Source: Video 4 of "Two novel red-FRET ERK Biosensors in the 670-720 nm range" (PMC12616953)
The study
The authors build two red/far-red FRET reporters of ERK kinase activity (REKAR67 and REKAR76) and compare them with an existing CFP/YFP FRET reporter, EKAREN4, in living human mammary epithelial MCF-10A cells.

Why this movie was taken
It is the reference channel for cells that express both REKAR76 and EKAREN4. Only the EKAREN4 readout is shown, as pseudo-coloured images of the CFP and YFP channel ratio: white is low FRET (low ERK activity), through yellow/orange to red for high FRET (high ERK activity). The colour bar runs from 0.24 (dark red) to 0.93 (white). The reporter is localized to the nucleus. Single panel, 20X objective, one image every 6 min, with a clock in hours (0.1 to 8.1 h). EGF (100 ng/mL) is added 30 min into the movie; the MEK inhibitor PD-0325901 and the EGFR inhibitor gefitinib (500 nM each; "PD/Gef") are added at 2.5 h. Labels at top right name the additions. The scale bar is unlabelled; it is 100 µm in the matching figure.

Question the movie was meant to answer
Does the EKAREN4 signal change over time and after each addition, how quickly, and how alike are individual cells?

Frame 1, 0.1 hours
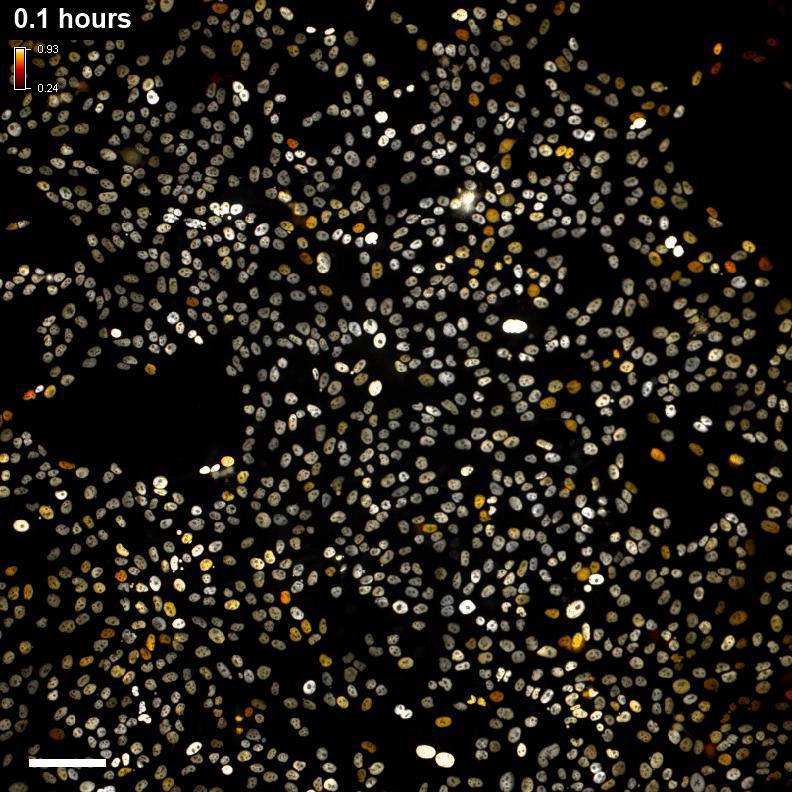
These MCF-10A cells are human mammary epithelial cells growing as a patchy sheet, and each carries EKAREN4 in its nucleus. Nuclei stand out evenly except for small dark spots, probably nucleoli that exclude the reporter. EGF normally binds EGFR and drives Ras, Raf, MEK and then ERK, part of which enters the nucleus. There ERK phosphorylates the sensor, which folds and raises FRET; phosphatases reverse this, so the readout reflects the balance of kinase and phosphatase. EGF will test how fast and how uniformly cells switch on; blocking EGFR and MEK together will then test how quickly activity collapses once its input is removed.

Before EGF, most cells sit at low ERK activity, with nuclei at the low-FRET end of the scale. The population is not uniform, though: a minority read intermediate to high, singly, in small groups, and along some margins of the sheet, notably at the upper right. In other work, MCF-10A cells fire sporadic ERK pulses, and cells at free edges or beside dying neighbours are often more active, so these may be such cells. One frame cannot separate a pulse from a fixed offset in a cell's reporter ratio. The few exceptionally bright nuclei probably reflect heavy expression or rounded cells, rather than ERK activity.

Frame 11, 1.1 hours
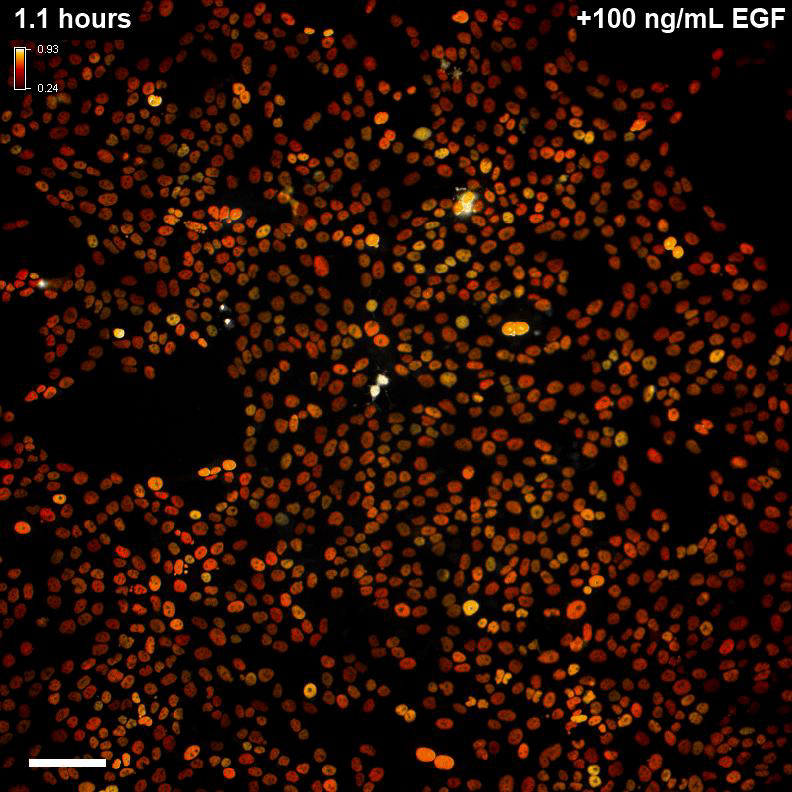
EGF has switched ERK on in nearly every cell. The sheet was still mostly at low FRET at 0.6 h, yet at 0.7 h about 98% of some 1,200 tracked nuclei were well up the scale, so most of the rise took a single 6-min interval; it peaked at 0.8 h. Such a synchronous jump suits a near-saturating dose engaging EGFR on all cells at once, with ERK kinase activity rapidly outpacing the phosphatases that reset EKAREN4. Before EGF, individual nuclei rose within a frame or two and fell back over about 20 min. Most nuclei that were high at 0.1 h were low by 0.6 h while others replaced them, and few stayed high throughout, so much of the basal variation is sporadic ERK pulsing.

By 1.1 h many nuclei, especially in the crowded interior, have slipped back to intermediate-high FRET, while cells beside open gaps remain somewhat higher on average. This looks like early, partial adaptation, probably through EGFR internalization, ERK feedback onto Ras/Raf and induced phosphatases; crowding may strengthen it. The heavily expressing nuclei respond too.

One central cell follows a different course because it is dividing. Its reporter spreads through the whole cell at 0.6 h as the nuclear envelope probably breaks down, the cell rounds up at only intermediate FRET while its neighbours peak, and it splits into two low-FRET bodies at 1.1 h.

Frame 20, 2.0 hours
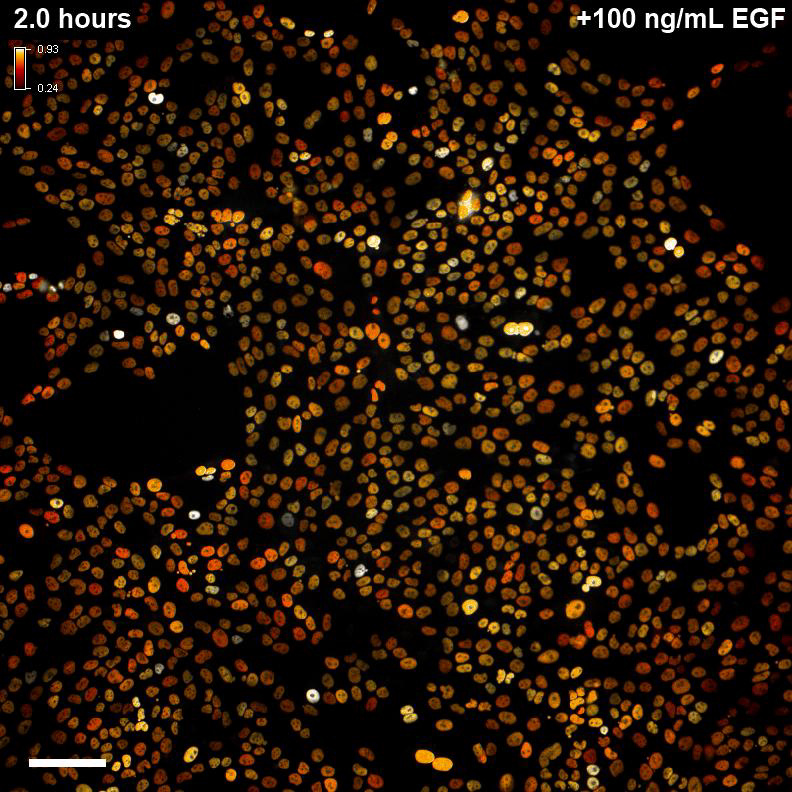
With EGF still present, ERK activity keeps easing down from its peak without shutting off. Most nuclei slide from high to intermediate FRET, with much of the fall complete by about 1.5 h and slower drift after that. The decline takes tens of minutes, against about 6 for most of the rise, which fits receptor loss and delayed negative feedback, probably including newly made phosphatases such as DUSPs, settling toward a lower kinase–phosphatase balance.

Individual cells now diverge. About 7% of nuclei have returned to the low-FRET end, while others stay high. Cells beside open gaps are now only slightly higher on average than those inside the sheet, so position explains little of the spread; differences in receptor input, feedback strength and fixed reporter ratio may explain more.

The dividing central cell completes mitosis: its two bodies swing from low to high FRET by about 1.3–1.5 h and settle as two small daughter nuclei. A neighbour just above follows the same course, round at first, split into two low-FRET bodies by 1.4 h and two high-FRET daughters by 1.7 h. During division the ratio does not follow that of the surrounding cells, so it should not be read as ERK switching off and on; loss of mitotic kinase activity or reporter redistribution could drive it.

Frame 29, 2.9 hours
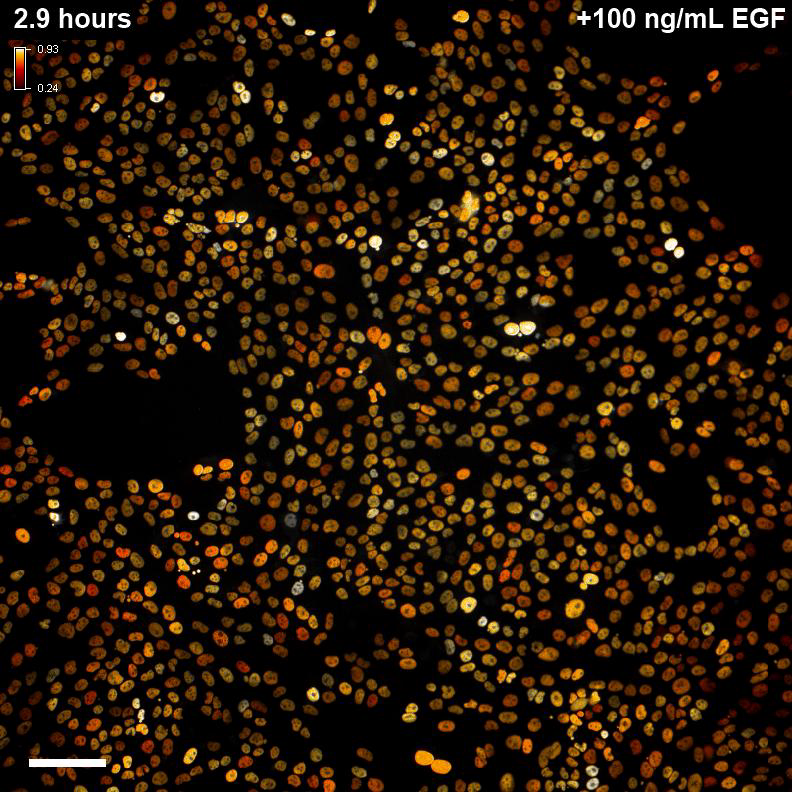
ERK is still active under EGF, nearly level now, and the inhibitors have not visibly taken hold. The typical nucleus barely moves between 2.0 and 2.9 h and stays well above the pre-EGF state, so continued receptor signalling is probably holding kinase and phosphatases in a slowly falling quasi-steady balance. There is no break near 2.5 h. Blocking MEK and EGFR together should let phosphatases reset EKAREN4 within minutes, and the label still reads EGF alone, so the drugs were probably not yet present; "2.5 h" may count from EGF addition.

The steady average hides cells that switch off and re-fire. About 6% of the tracked nuclei sink during adaptation, some almost to the pre-EGF level, then climb back within a few frames; one cell near the upper right does so at about 2.2–2.3 h. Their nuclei stay intact, so these are probably genuine secondary ERK pulses, as expected if negative feedback relaxes while EGF persists. Neighbours re-fire out of step, and cells beside gaps no longer differ clearly from those inside the sheet.

A third cell, right of the earlier dividing pair, also divides: it rounds up and drifts to low FRET, splits into two bodies by 2.1 h, and its daughters turn high from 2.3 h and persist as small nuclei.

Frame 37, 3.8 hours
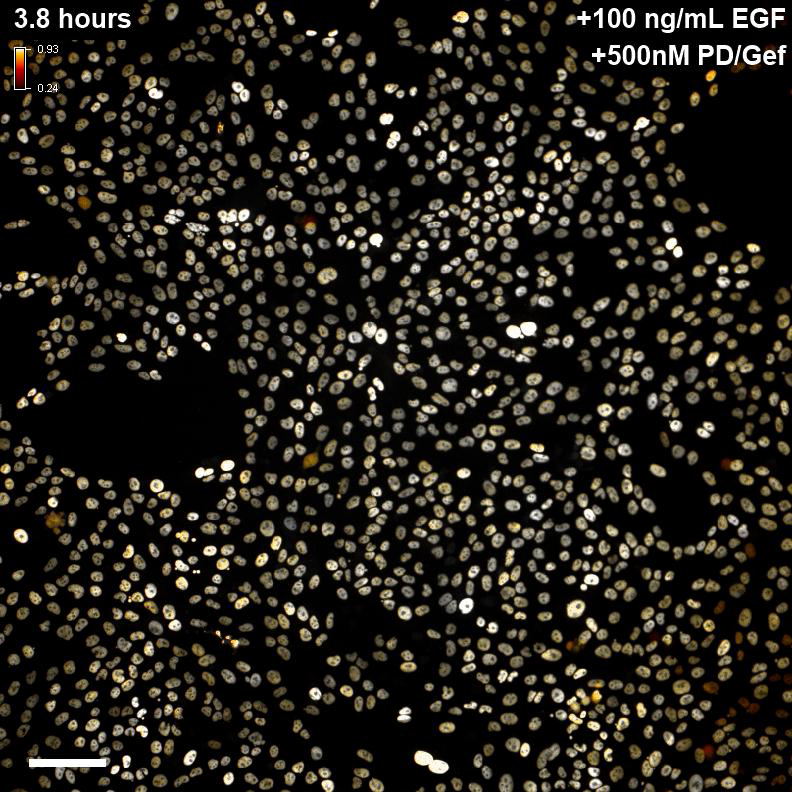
The inhibitors have collapsed ERK activity across almost the whole sheet, including cells that had stayed high or re-fired under EGF. Their label is on by 3.1 h, which supports counting the stated 2.5 h from EGF addition. Most of the drop is already done at 3.1 h; about 96% of tracked nuclei are low or nearly so by 3.2 h and 99% by 3.3 h, then hold there to 3.8 h. With EGFR and MEK blocked, existing ERK is no longer re-phosphorylated, so phosphatases inactivate it and reset EKAREN4 within minutes. The sustained signal therefore needed continuous upstream input.

The cells also become more alike than before EGF, so much of the earlier spread reflected real ERK differences, with only small reporter offsets left. Faint nuclei at the lower right are the main lasting exception and may be unreliable ratios.

The brief exceptions are cells in mitosis. One in the upper centre spreads its reporter through the cell at 3.2 h, rounds up at intermediate FRET, and is back low by 3.7 h before splitting into two bodies by 3.8 h; another near the right edge follows nearly the same course. CDK1 is the probable cause, since it can affect several ERK reporters independently of ERK (PMC7615346).

At the lower left, a heavily expressing nucleus abruptly loses its contents into an irregular, spiky patch at 3.4 h, probably as the cell dies.

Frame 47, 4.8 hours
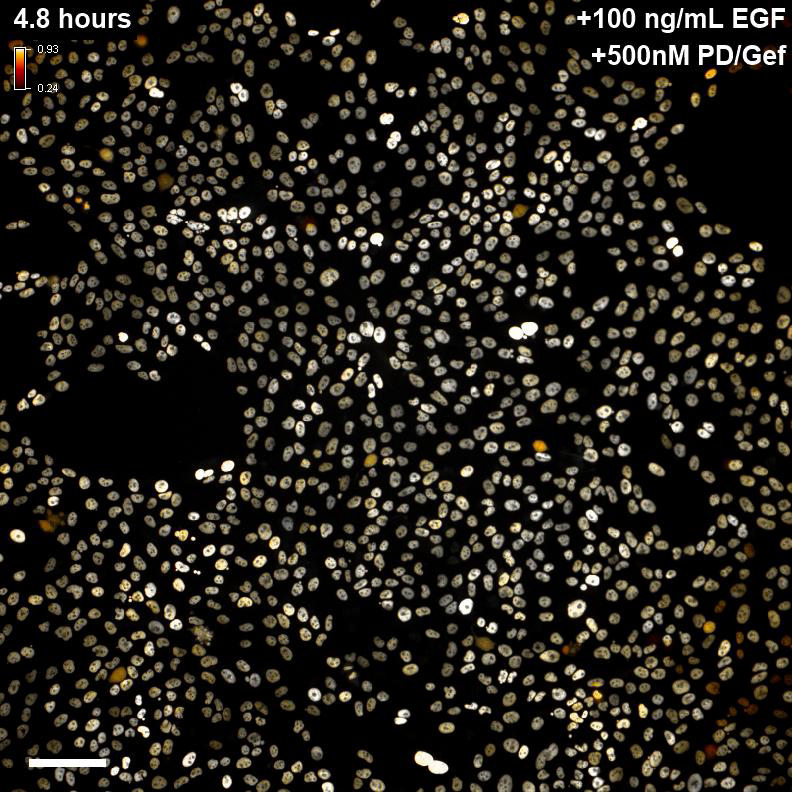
MEK and EGFR blockade keeps ERK silent across the sheet: almost every nucleus, crowded or marginal, stays at the low-FRET end for another hour despite EGF. There is no sign of rebound, so phosphatases keep the upper hand and no bypass route detectably re-arms ERK.

The exceptions are scattered, isolated nuclei, and their identities change, unlike the neighbour-wide response to EGF. One right of the large left gap is intermediate and compact at 3.8–4.0 h, fades by 4.1 h, and becomes two close low-FRET daughters by 4.2–4.3 h that stay near the low end. This is a division, and it fits the mitotic explanation: CDK1 could phosphorylate the sensor while MEK is blocked, and its loss at mitotic exit would let phosphatases reset it. Two more central cells turn intermediate or high by 4.5 h as their reporter spreads beyond the nucleus and the interior becomes smooth, which suggests nuclear envelope breakdown and mitotic entry. A lower-left cell starts the same spread at 4.7 h.

The reporter from the ruptured lower-left nucleus remains a dim, lobed patch whose shape slowly changes without forming daughters. It is probably the remains of a dying cell, so its ratio should not be read as ERK.

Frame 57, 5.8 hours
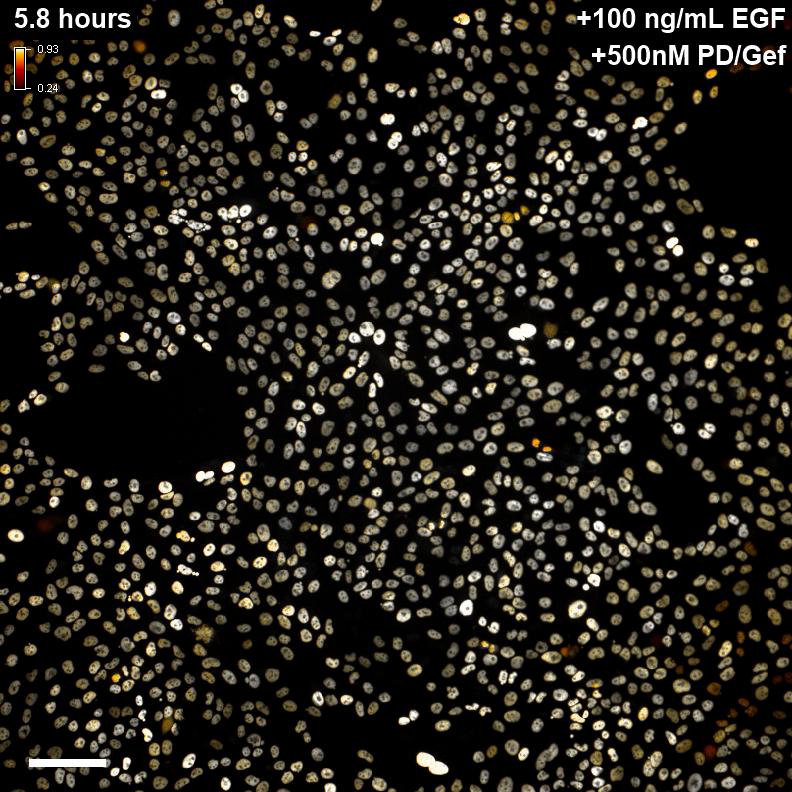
MEK and EGFR blockade still holds ERK low across the sheet, yet cells keep dividing, and mitosis now accounts for most of the exceptions. Of the two central cells noted earlier, the right one stays intermediate to high until 5.0 h, drops by 5.1 h, becomes two small low-FRET bodies by 5.3 h, then two high-FRET ones by 5.5 h. The left one runs slightly ahead, and its pair is relaxing toward low by 5.8 h. Others nearby follow staggered versions of this course. CDK1 phosphorylating the sensor, then being lost at anaphase, fits the first rise and fall. The daughters' second rise is less clear: perhaps it reflects reporter re-entering new nuclei, or another kinase.

The low-then-high sequence of the daughters matches the divisions seen under EGF, so it does not depend on ERK being on. It is not identical in every daughter: at the lower left, one of two sisters turns high by 5.8 h while the other stays lower. Cells already past the G1 commitment point generally no longer need ERK to complete division.

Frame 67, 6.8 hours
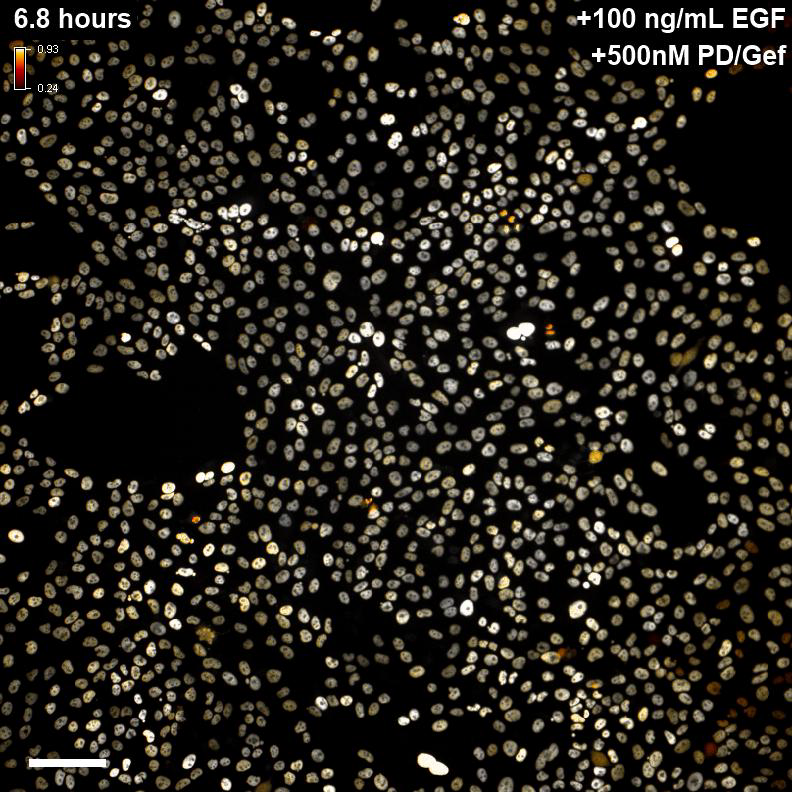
MEK and EGFR blockade still keeps ERK low across the sheet, with no synchronous rebound, while scattered cells continue through mitosis.

The cell right of the very bright central pair stays intermediate and smooth until about 6.1 h, loses that signal by 6.3 h, appears as two small bodies by 6.5 h, then as two high-FRET daughters at 6.8 h. This repeats the earlier course. The daughters' second rise is usually temporary: the high pair below it fades between 6.1 and 6.8 h, and two other pairs lower in the sheet relax by about 6.5 h. Reversal over tens of minutes to about an hour argues against permanent reporter damage in these cells, but cannot separate transient kinase activity from reporter re-import or maturation effects.

One division fails. A cell below the left central pair splits at about 5.9 h and gives two high-FRET bodies by 6.2 h, but these break into several small fragments by 6.7 h, so both daughters probably die.

Two other cells enter mitosis. One, left of the right-hand gap, shows a faint, spread-out signal at 6.5 h that becomes compact and higher-FRET by 6.8 h. The other, farther up and right, spreads its signal into an elongated shape. Nuclear envelope breakdown probably releases the reporter into the cytoplasm.

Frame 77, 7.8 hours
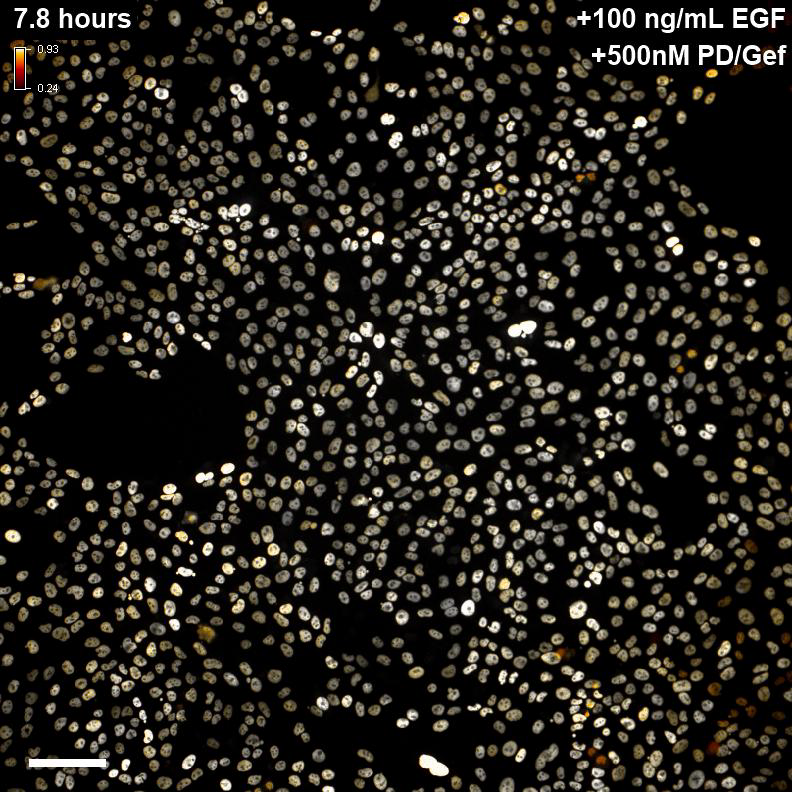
MEK and EGFR blockade still suppresses ERK across the sheet nearly five hours after the inhibitor label appeared. Nuclei at margins and in crowded areas stay at the low-FRET end, with no shared rebound despite EGF.

Mitosis continues to produce local exceptions. The cell that had spread its reporter at the upper right rounds up at intermediate FRET by 7.0–7.1 h, loses signal as it separates around 7.3–7.5 h, and yields two small high-FRET daughters by 7.8 h. The smooth nucleus near the upper-right sheet margin likewise becomes a high-FRET pair by 7.6 h. The daughters beside the very bright pair stay high until about 7.1 h and reach low FRET by 7.5 h. This recurrent pulse under MEK blockade makes ERK an unlikely cause; re-import or maturation of reporter, or another kinase, remains possible.

The compact cell left of the right-hand gap also divides, splitting into two nuclei by 7.1 h, but its daughters stay at the low-FRET end through 7.8 h. The second rise is therefore common but not an obligatory part of division. These daughters are not clearly brighter than some that did turn high, so dim reporter alone does not explain who rises.

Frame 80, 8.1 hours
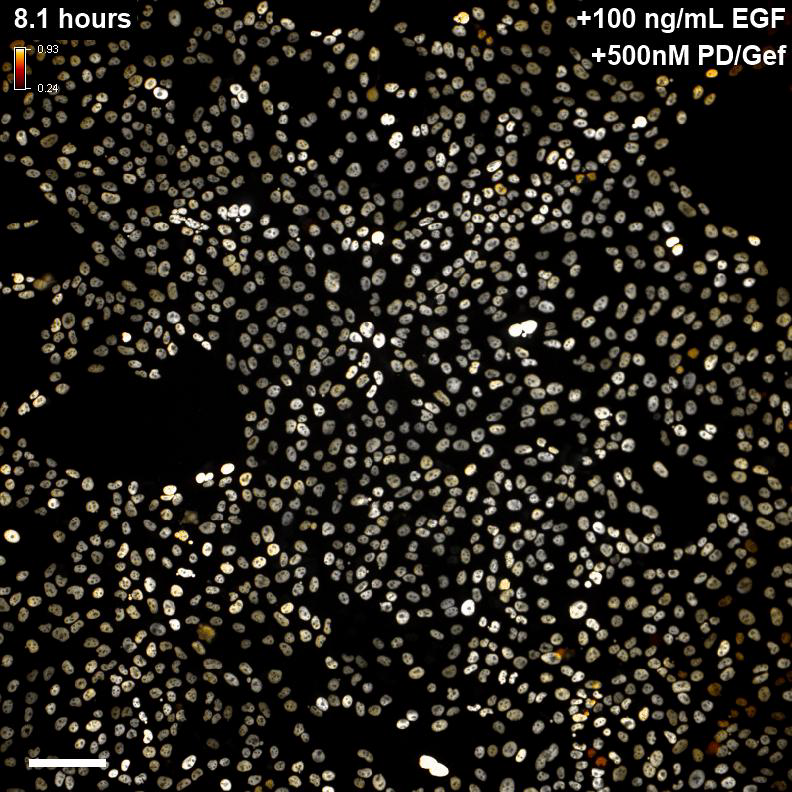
MEK and EGFR blockade holds ERK low to the end of the movie, about five hours after the inhibitor label appeared. Margin and crowded nuclei alike stay near the low-FRET end with no shared rebound, so phosphatases still dominate despite EGF.

The local changes again look mitotic. Near the top centre, a cell whose reporter was spread along an elongated body at 7.8 h becomes compact at intermediate FRET by 8.1 h, consistent with rounding after nuclear envelope breakdown. Farther right along the top, a cell that rounded up from about 7.1 h and split by 7.6 h now has two small high-FRET daughters. The daughter pair near the upper-right margin is easing toward intermediate, while the newer pair above the right-hand gap remains high.

Overall, EKAREN4 reports a fast, nearly uniform rise to EGF, slower and uneven adaptation in which a few cells re-fire, then rapid, nearly uniform inhibition. The asynchronous mitotic signals persist under MEK blockade, so they should not be counted as ERK pulses.

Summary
MCF-10A cells relay EGF through EGFR, Ras, Raf and MEK to ERK, and nuclear EKAREN4 reports the balance between ERK and the phosphatases that reset the sensor. At 0.1 h most cells sat at low activity, with a scattered active minority; most of these were pulsing, since few stayed high to 0.6 h. EGF drove about 98% of tracked nuclei well up the FRET scale between 0.6 and 0.7 h, with a peak at 0.8 h. Activity then eased over tens of minutes, much of it by about 1.5 h, and settled unevenly at intermediate levels through 2.9 h, while about 6% of cells sank and re-fired. Receptor loss, feedback and induced phosphatases are the probable causes, though none was seen directly. Once MEK and EGFR were blocked (label on by 3.1 h), nuclei fell to intermediate FRET at 3.1 h and nearly all reached low FRET by 3.2–3.3 h, so the sustained signal needed continuous upstream input. ERK then stayed low across the sheet to 8.1 h without a shared rebound. Individual cells kept dividing throughout, before and after the drugs, and gave brief, local FRET changes; one pair of daughters probably died at about 6.7 h.

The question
The EKAREN4 signal clearly changes after each addition. Most of the rise to EGF took one 6-min interval and was nearly uniform. The fall after the inhibitors took about 10–20 min and left cells more alike than before EGF. Between them, cells adapted slowly and diverged, as the mixed nuclei at 2.0 h show. Comparing 0.1, 2.0 and 4.8 h shows the three states, and 6.8 and 8.1 h show lasting suppression. The spread between nuclei roughly doubled under EGF and fell to about half its starting value under the drugs. That comparison rests on the displayed scale, which may compress differences at its low-FRET end, and there is no vehicle control. The exact drug addition time is also uncertain, because the label appears later than 2.5 h on the clock.

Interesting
First, dividing cells change FRET independently of ERK: intermediate when rounded, low as they split, then often a temporary second rise in daughters (the small high pairs at 6.8 h). Daughters show that rise with and without MEK blockade. CDK1, which can affect several ERK reporters (PMC7615346), could cause the intermediate state; re-import, maturation or another kinase could cause the second rise, which at least two divisions lacked. In the companion REKAR76 movie of the same field, the same daughters show little second rise, so it may be specific to EKAREN4. I am sure of the pattern, unsure of the causes. A phospho-dead EKAREN4, a DNA marker and CDK1 inhibition would test them.

Second, some cells re-fire under constant EGF (about 1.6–2.9 h), dropping toward baseline and recovering within minutes with intact nuclei. Relaxing feedback could produce such pulses. Confidence is fairly high in the events, low in the mechanism; a longer EGF-only movie with phosphatase or feedback inhibition would test it. Position matters less: cells beside gaps were only slightly higher at 1.1 h, and the difference was gone by 2.9 h.

Third, nuclei were more alike at 4.8 h than before EGF, so much basal variation probably reflects real ERK pulses. Confidence is moderate to high, although faint nuclei at the lower right stayed high under the drugs and may be unreliable ratios. Adding inhibitors without EGF, with expression measured per cell, would test it.

